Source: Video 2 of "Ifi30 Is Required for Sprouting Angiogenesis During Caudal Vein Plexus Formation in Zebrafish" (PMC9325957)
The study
The authors use a translation-blocking morpholino (MO), injected at the one-cell stage, to lower Ifi30 in zebrafish embryos, and examine blood vessel formation in the tail, chiefly the caudal vein plexus (CVP), a venous network in the ventral tail.

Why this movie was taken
It is the Ifi30-MO half of a pair with a control-MO film, made to follow endothelial cell behaviour live. The embryo is Tg(fli1ep:EGFP-CAAX)ntu666: endothelial cells carry membrane-targeted EGFP (green), outlining their surfaces. Single panel, confocal time-lapse of the anaesthetised, agarose-embedded embryo's tail, stated as 30 to 36 hours post fertilization. The printed clock runs from 0:00:00 to about 5:20:17 (h:min:s). Scale bar 40 µm.

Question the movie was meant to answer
How do the endothelial cells of the CVP region behave over this period in an Ifi30-MO embryo, including any sprouting from the vein?

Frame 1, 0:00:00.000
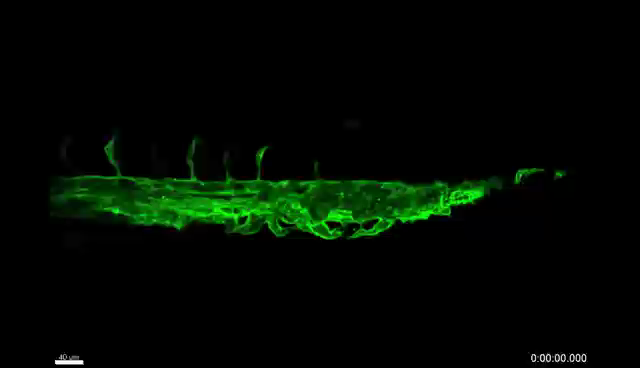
The endothelium of the tail is building two vessel networks from one axial trunk, the dorsal aorta with the caudal vein beneath it. In zebrafish generally, intersegmental sprouts leave the aorta dorsally under VEGF signalling, while venous cells sprout ventrally, largely under BMP (PMC7518251), extending filopodia, migrating and fusing into the loops of the CVP. That honeycomb later carries venous return and houses blood stem cells. Ifi30 encodes a lysosomal thiol reductase best known from antigen processing (PMC3885806); lowering it here tests whether venous cells need it to sprout and connect.

Membrane EGFP shows that ventral angiogenesis has already begun but is uneven. In the middle of the tail, venous cells have bulged out and enclosed several openings, an early plexus, whereas toward the trunk the ventral edge carries only a small point, and toward the tail tip the endothelium is a compact, tapering strand with a few separate cells beyond it. Dorsally, the intersegmental sprouts are thin, at most about 60 µm tall, and no vessel joins their tops. In the control film at the same clock time, one trunkward sprout already stands about 90 µm tall and branches at the dorsal roof, and the plexus reaches deeper. This embryo is therefore behind that control at the start, but a general delay, field position or the morpholino could each explain it.

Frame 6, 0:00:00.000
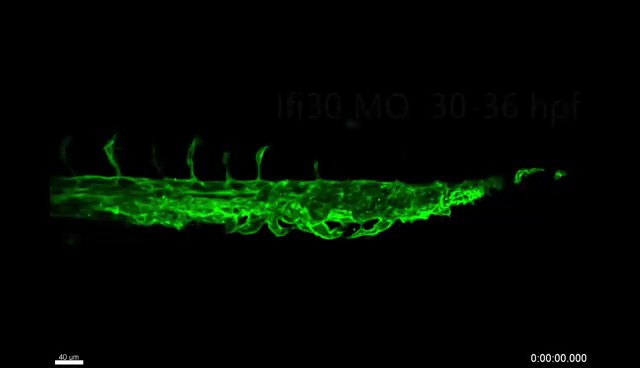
The endothelium has not had time to do anything: the clock still reads zero, and every sprout and ventral loop keeps its position and shape. The sharper membrane outlines come from video compression clearing, so they are not growth or a rise in EGFP.

The fading-in title reads "Ifi30 MO 30-36 hpf", which settles the treatment: these are endothelial cells of an embryo given the Ifi30 morpholino, though the label cannot show how far the protein fell.

The clearer starting state adds some detail. Intersegmental sprouts that looked nearly absent are present as dim, thin stalks between the stronger ones, so some of the apparent unevenness was poor visibility. The dim ones probably lie deeper, perhaps on the embryo's far side. The venous cells' openings in mid-tail are cleanly bounded by membrane, giving a baseline against which new ventral sprouts or fusions can be judged.

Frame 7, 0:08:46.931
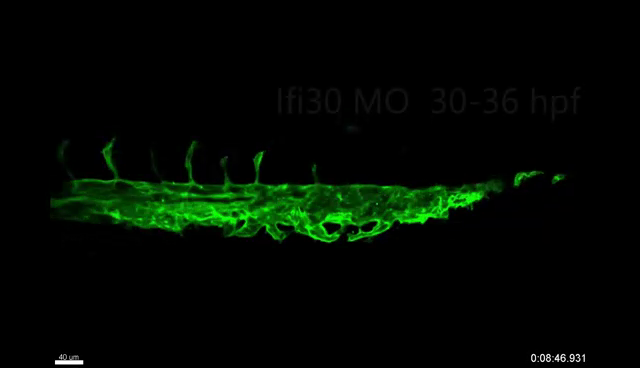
The venous endothelial cells are reshaping their ventral fronts, but they make no clear new connection in these nine minutes. The clearest change is in the cup-shaped sprout just trunkward of the large mid-tail openings. Its rounded lower edge has drawn into an angular, ventrally pointing tip, and the opening beside it looks wider. Actin-driven protrusion at the leading edge would probably produce such a change this quickly, although a slight change in focal plane could alter the outline too. The larger loops persist, so the early plexus is holding together.

The intersegmental sprouts keep nearly the same height above the aorta. The tallest of the tailward ones has lost some of its fine tip extension and looks blunter, perhaps a filopodium retracting. This is no evidence of arrest, since growth of a few micrometres per hour would be barely measurable here. The whole tail has shifted about 3 to 5 µm ventrally, slightly more toward the trunk, which is movement of the embryo rather than endothelial migration.

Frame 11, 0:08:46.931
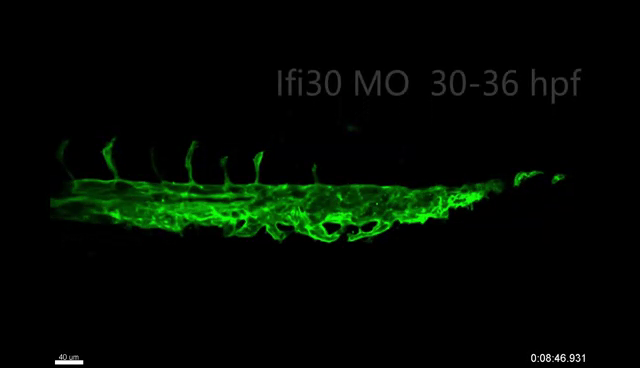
The endothelium has not moved on in time: the clock still reads 0:08:46, and the venous loops, ventral tips and intersegmental sprouts keep their outlines. This is one confocal time point held on screen, so the lack of change says nothing about whether loss of Ifi30 slows the cells.

The held view does show one place where the plexus is incomplete. Between the two large mid-tail openings, the venous cells' ventral arms end facing each other across a narrow gap that is still open ventrally. In other zebrafish plexuses, neighbouring sprouts meet through filopodia, form new junctions and then join their lumens, so this gap is a likely site for such a fusion. The arms could instead be joined outside the imaged depth, or retract later. Whether the gap closes will be a direct test of these cells' ability to connect.

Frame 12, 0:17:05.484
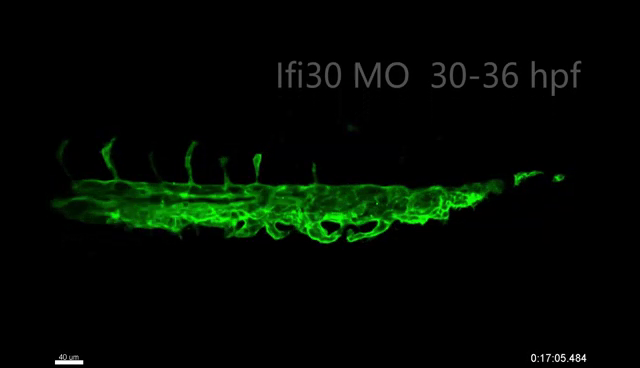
The venous endothelial cells are remodelling the early plexus by rearranging a connection within it, and they have not yet sealed its open ventral edge. The fine membrane strand that closed off the trunkward end of the more tailward large opening is no longer visible. That opening now reaches farther trunkward, and the adjoining arm ends in a thicker, blunt tip curling dorsally. Probably the strand was a slender protrusion or thin cell bridge that detached and was pulled into the arm, or slid along it. It could also have left the imaged depth. The gap between the two facing arms remains open, so the fusion I proposed there has not happened.

The neighbouring trunkward sprout has rounded up again. The pointed tip noted earlier was therefore brief and not sustained advance, as protrusions that extend and withdraw would produce. The intersegmental sprouts stay nearly the same height, and one keeps a blunt, club-shaped top. Without the control, this cannot be attributed to Ifi30 loss.

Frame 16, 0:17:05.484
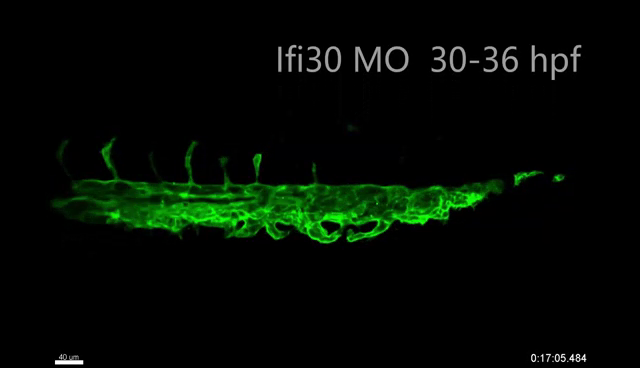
The endothelium has not advanced in time: the clock still reads 0:17:05, and the facing ventral arms, loops and intersegmental sprouts are the same as before. This is the same time point held on screen, so the stillness says nothing about how Ifi30 loss affects these cells' motility.

The held view does refine the reading of the tail tip. The endothelial cells there are packed together, but those along the ventral side carry short, fine membrane spikes, probably filopodia, so this end has protrusive cells even though it has opened no large loops. Small membrane rings at the ventral margin just trunkward could be tiny early openings, or simply small rounded cells or blebs. Only widening over later time points would support new plexus loops. The elongated cell beyond the tip remains separated from the strand by a dark gap. It may be an endothelial cell yet to join, or another fli1-expressing cell type.

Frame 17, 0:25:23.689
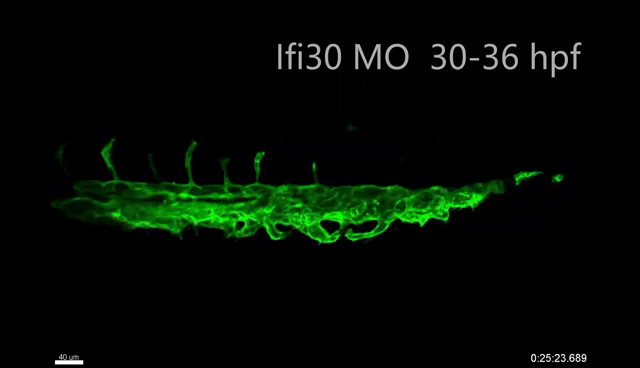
The venous endothelial cells keep probing ventrally but still have not linked the two facing mid-tail arms. The gap is much as it was, so over eight minutes neither arm bridges it or clearly withdraws. The tailward arm has become slimmer and more even in outline, as if its cells were elongating, and a fine spike, probably a filopodium, now projects from the underside of the trunkward loop.

Farther tailward, a blunt ventral bump has sharpened into a point a few micrometres longer. This could be a new sprout starting, but earlier points here were short-lived. The small rings beside it have become less distinct rather than wider, which weakens the idea that they were early plexus openings.

Inside the vein region, rounded membrane outlines now stand out above the tailward opening. They may be cells rounding for division, fli1-expressing blood progenitors, or structures entering focus. Dorsally, the club-topped intersegmental sprout has bent its tip tailward with little gain in height, so its leading cell is still motile.

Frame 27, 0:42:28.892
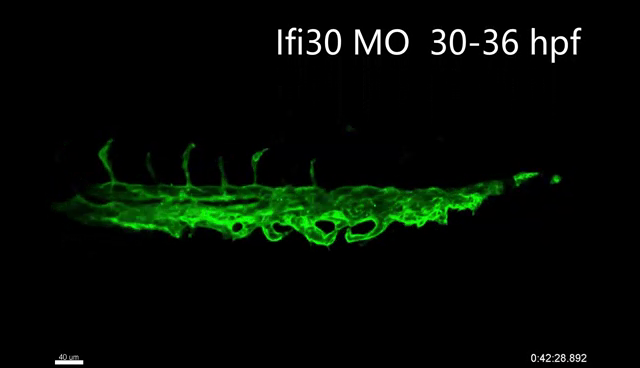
The venous endothelial cells are now closing the more tailward mid-tail loop on itself, not joining it to its neighbour. Over these 17 minutes the blunt arm that was curling dorsally has lengthened upward, and by the end its tip meets the vein above, so the opening is again ringed by membrane, though faintly at the contact. Probably the arm's leading cell extended dorsally and made contact there, though overlap in depth could mimic a junction, and an outline cannot show a lumen. The facing loop has drawn into a ventral wedge with a fine spike, and the gap between the two loops looks somewhat wider.

The rounded outlines above this opening persist as irregular, curved membranes without visible daughter cells, which gives no support for division.

Dorsally, the tailmost sprout has become slimmer and several micrometres taller, its bright bulge now lying below a thin tip. Just tailward of it, the roof of the vessel trunk has begun to dip, by about 8 µm, so the endothelium there is probably thinning or shifting ventrally, although movement out of the imaged depth could contribute. The club-topped sprout has extended its tip farther tailward. Loss of Ifi30, whatever its extent here, has therefore not stopped protrusion.

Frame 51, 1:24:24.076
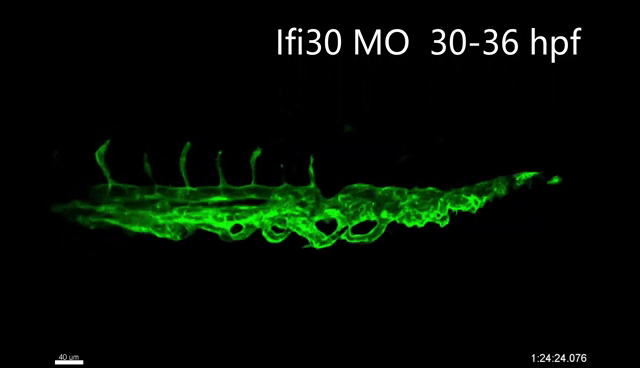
The venous endothelial cells are now connecting the two large mid-tail loops. By about 0:59 the tailward loop sends a fine spike, about 7 µm long, into the gap of roughly 10 µm; by 1:07 it reaches the facing loop, and by 1:24 the two walls meet along the ventral edge, leaving only a slit between them. This sequence fits contact led by a filopodium, though contact is not yet a junction or a shared lumen. The arms of the cup-shaped sprout also come to ring its opening by 1:24, and the trunkward large opening grows by nearly half, so the early plexus is linking and widening. The wedge on the trunkward large loop meanwhile becomes a slender process pointing trunkward, present from about 0:59, which meets no partner. Toward the tail tip the ventral cells stay compact and spiky, with one pointed lobe enclosing an opening only a few micrometres wide, while the elongated cell beyond now nearly meets the strand.

Dorsally, the tailmost sprout has grown several micrometres, and a faint new sprout appears trunkward of it from about 0:59. Just tailward of the tailmost sprout, the dip in the trunk's roof deepens to about 17 µm; the aortic roof of the control film shows no such step there, but one embryo of each kind cannot tie it to Ifi30. In the control by now, two sprouts are already joined at the dorsal roof.

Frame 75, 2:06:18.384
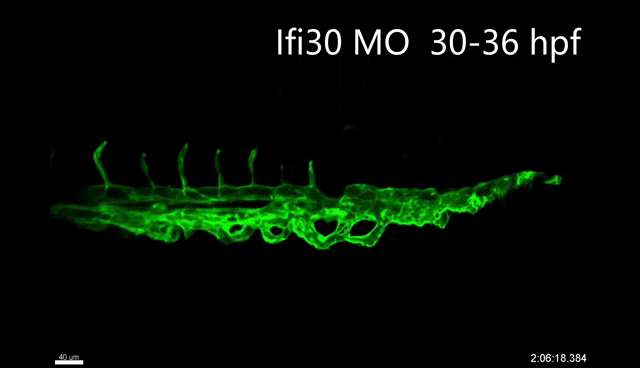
The venous endothelial cells are consolidating the loops they have made more than adding new ones. The slender trunkward process on the large loop is still present at about 1:32 but gone by 1:41, leaving a blunt ventral wedge; it withdrew, or was absorbed into the loop, without reaching its neighbour. In contrast, the two large loops now share a nearly continuous ventral margin, with fine strands and small gaps between them. This supports contact and probably new junctions, though not yet a shared lumen.

Trunkward, a ventral bulge has become a more distinct, curled lobe, so sprouting has not stopped. Toward the tail tip the pointed lobe keeps its tiny opening, and no large loop forms. The elongated cell beyond now appears to touch the strand, and fine spikes hang beneath it and the adjoining strand, so these cells are still probing.

Dorsally, the intersegmental sprouts gain almost no height; the tailmost loses part of its thin tip and the faint one stays short. In the control film over the same interval, three trunkward sprouts become joined at the dorsal roof, so this embryo's advance is slower than in that control, whether from Ifi30 loss or a general delay.

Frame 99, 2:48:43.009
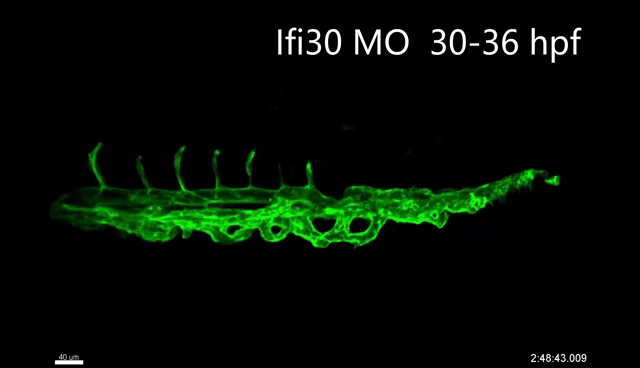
The venous endothelial cells are turning the contact between the two large mid-tail loops into a broad ventral bridge. By about 2:23 their facing arms form one continuous ventral edge, which flattens by about 2:40 and persists to 2:48, so the fusion site proposed earlier now looks joined, with narrow slits left above the bridge. The bridge and the tailward loop's ventral limb have widened, with bright membrane on both sides of a dimmer interior. That would fit a tube opening a lumen, but flattened cells could look alike, and EGFP does not show flow. The tailward opening, which is the space outside the vessels, shrinks by about a sixth and rounds over the same period, probably because the cells around it spread inward.

A fine spike appears under that loop by about 2:40, so its cells are still protrusive, but no new large loop forms. Near the tail tip, the ventral spikes become more numerous. The intersegmental sprouts still gain almost no height. The venous cells of this morphant can therefore connect, but the plexus is no deeper than at the start, about 66 µm from aortic roof to ventral edge, whereas the control film's has deepened from about 80 to 97 µm over the same time.

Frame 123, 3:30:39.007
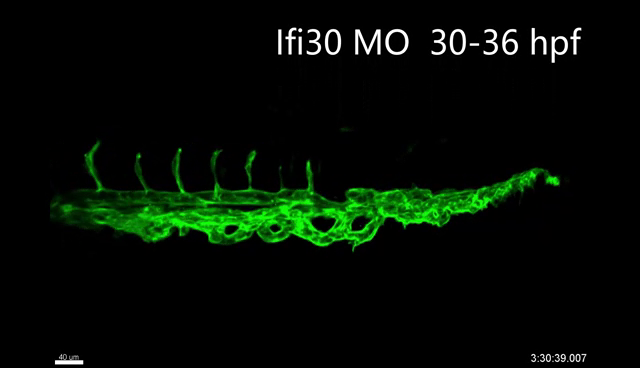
The venous endothelial cells are now thickening the loops they have and sending out one longer-lived ventral sprout. The spike under the tailward large loop lengthens from a short point to a process about 14 µm long. It changes angle and outline but persists to 3:30, so it has outlasted most earlier tips. Probably a tip cell is extending actin-based protrusions there, though it meets no partner and could still retract. Beside it, the tailward opening narrows by about a quarter and tapers as the surrounding cells spread inward, while the joined ventral bridge holds, which supports a stable connection.

Toward the tail tip, the small pointed lobe becomes rounder but keeps its tiny opening, which has not widened, so it is not growing into a plexus loop. The last separate cell beyond the strand becomes tethered to it by a thin, arching membrane by about 3:05 to 3:22, suggesting that the strand lengthens partly by joining separate cells.

Dorsally, the intersegmental sprouts gain little height. From about 3:22, one shows paired membranes at its base, possibly a lumen opening from the aorta, but a focal shift could expose the same outline. A small point also rises from the dorsal side of the tailward endothelium by 3:30. Morphant cells therefore remain protrusive, with little net expansion here.

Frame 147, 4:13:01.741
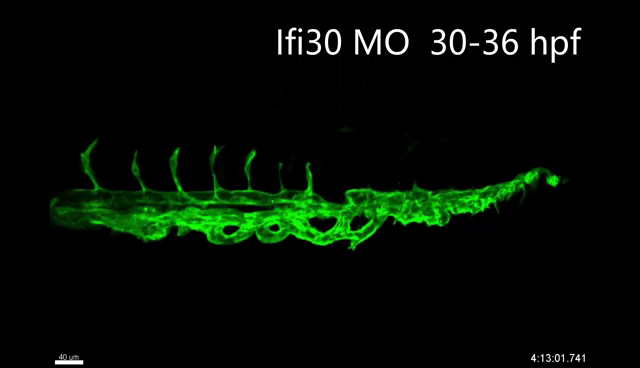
The venous endothelial cells are maintaining the plexus and probing its borders, with no new ventral loop. The process under the tailward large loop has survived another 42 minutes but gained little length. Its base has broadened and its end has become blunt and knobbly, as if the cell body were moving into it while the tip looks for a partner. The joined bridge holds, and both large openings keep nearly the same area, so the cells around them have stopped spreading inward for now.

Toward the tail tip, several ventral spikes lengthen, probably filopodia, so these compact cells remain protrusive without opening loops. The tiny opening beside the rounded lobe disappears by 4:13, closing rather than widening. On the dorsal side, the short point seen at 3:30 reaches about 10 µm, possibly a new intersegmental sprout.

Farther trunkward, most intersegmental sprouts gain only a few micrometres. The paired membranes at one sprout's base have given way to a thin stalk while its tip extends slightly, so my suggestion of a lumen opening there is weakened. In the neighbouring trunkward sprouts, dim, broad cell bodies sit partway up the stalk, and by 4:13 one of them has rounded into a compact body. Protrusion clearly continues in this morphant, but yields little net expansion.

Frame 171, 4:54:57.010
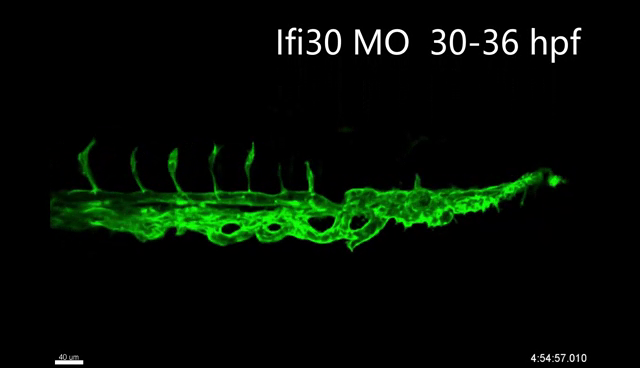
The intersegmental endothelial cells now show the clearest advance, and at least one of them probably divides, while the venous plexus largely holds its shape. In one trunkward sprout the cell body shortens and brightens into a rounded body around a single dark centre by about 4:29 to 4:37. At 4:46 there are two dark centres with bright membrane between them, and at 4:54 a bright transverse membrane crosses the sprout. Rounding followed by a new partition is what cytokinesis would produce, with two daughters stacked along the stalk, though a nuclear marker would be needed to prove it. The next sprout toward the trunk has a similar rounded body until 4:21 that then stretches out, so it may have divided too, but no partition is clear.

Toward the tail tip, the short dorsal point lengthens steadily to a slim process about 22 µm tall, supporting a new intersegmental sprout. Farther trunkward, the sprout that had leaned tailward straightens and gains roughly 10 µm steadily over the interval. Their tip cells are probably protruding dorsally.

Ventrally, the process under the tailward loop loses its knobbly end and becomes a tapered wedge, still without a partner. The ventral bridge persists and no new loop forms. Protrusion thus remains active in this morphant, but ventral expansion stays limited.

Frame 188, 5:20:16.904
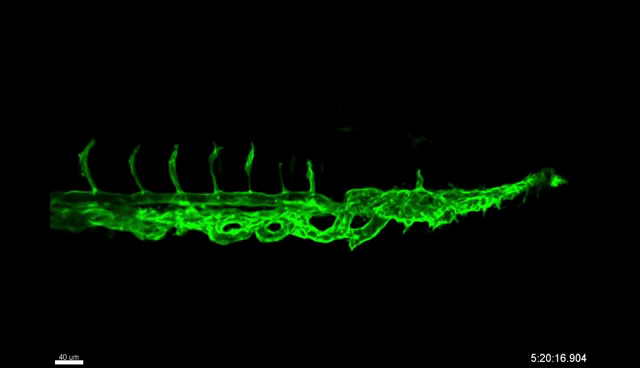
The venous endothelial cells end the film still protrusive, but they have not converted that activity into new plexus. Toward the tail tip, cells beside the rounded lobe send out several pointed ventral processes between about 5:03 and 5:12, the longest more than 10 µm and still present at 5:20, probably filopodia, while the lobe itself shrinks and loses its smooth outline. None encloses a new opening. In mid-tail, the joined ventral bridge and four openings remain, the tailward one is slightly smaller, and the wedge beneath it still has no partner.

Dorsally, the tailmost new sprout gains several more micrometres. In the sprout whose cell had rounded, the transverse membrane persists to the end while the body slims and the sprout gains about 7 µm, which fits two daughter cells elongating along the stalk after division. No vessel joins the sprout tops.

Over the film, these morphant cells extended, retracted, made several lasting contacts and probably divided, yet the endothelium from aortic roof to ventral edge stayed about 65 µm deep. The control film ends with a plexus about 97 µm deep, many small openings and intersegmental tops joined along the dorsal roof. The difference fits a need for Ifi30 in venous expansion, but one embryo of each kind cannot separate that from a general delay.

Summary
Endothelial cells build the tail's vessels by sprouting from the axial vessels, ventrally into the caudal vein plexus and dorsally as intersegmental vessels. Sprouts extend, retract or meet a partner; lasting contacts become loops. In this morphant, venous cells had already outlined several mid-tail openings at 0:00. The tailward loop lost a strand by 0:17 and was ringed again by 0:42. A fine spike then crossed the gap between the two large loops by 1:07, their walls met by 1:24, and a continuous ventral bridge spanned the site from about 2:23 to the end. The cup-shaped sprout also closed around its opening by 1:24. Afterwards these cells mostly thickened their loops. A process beneath the tailward loop grew from about 2:40 to roughly 14 µm, then became a wedge without a partner. Toward the tail tip, cells repeatedly formed spikes but no large loop. Dorsally, the sprouts nearly stalled from about 1:30 to 3:30; several then gained about 10 µm or more, a new one rose near the tail tip from about 3:30, and one sprout's cell probably divided between 4:37 and 4:54. By 5:20 four ventral openings remained, and no vessel joined the intersegmental tops.

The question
The movie shows clearly how the venous cells behaved: they protruded throughout (spikes at 0:42, 3:30 and 5:20), withdrew many protrusions, such as the slender process seen at 1:24 and lost by 1:41, and made lasting contacts (loop ringed from 0:42, loops bridged from 1:07, cup ringed by 1:24). Sprouting was therefore present but added little plexus: aortic roof to ventral edge measured about 67 µm at the start and 65 µm at the end. In the control film it deepened from about 80 to 97 µm, mostly in the first two hours, with more ventral spikes during that time, many small openings, and intersegmental tops already joining by 1:24. So in this pair the morphant cells sprout less, expand the plexus little and fail to link dorsally. That fits a need for Ifi30, but each film follows one embryo, the morphant was already behind at 0:00, and there is no knockdown measure or rescue. A general delay could explain both networks lagging. Membrane label also leaves lumens and flow unresolved.

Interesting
First, an elongated cell isolated beyond the tail tip at 0:42 touches the strand by about 2:06, and the last cell beyond it is tethered by about 3:22. The vessel may extend partly by joining separate cells. The control also has a separate piece beyond its tail tip, so such cells are not peculiar to the morphant. I am fairly sure of the contact, but unsure of the cells' identity or a real junction. Photoconversion, with a VE-cadherin reporter, would test this.

Second, in one intersegmental sprout a cell rounds up, two dark centres appear and a transverse membrane then crosses the sprout from 4:54 to the end. Slow vessel growth here is therefore probably not a simple stop in division. I am fairly sure of the partition; a nuclear reporter, counted in controls and morphants, would settle how often cells divide.

Third, just tailward of the tailmost early sprout, the roof of the vessel trunk dips from about 0:33 to some 17 µm by 1:24 and stays down, so the aorta's outline slopes ventrally there, while the control's roof shows no such step. The dark space between aorta and vein meanwhile extends tailward, being widest near 2:00. The aorta may be shaped abnormally at this point, but tilt or focus could contribute and my confidence in the cause is low. Arterial and venous reporters in complete z-stacks would test it.

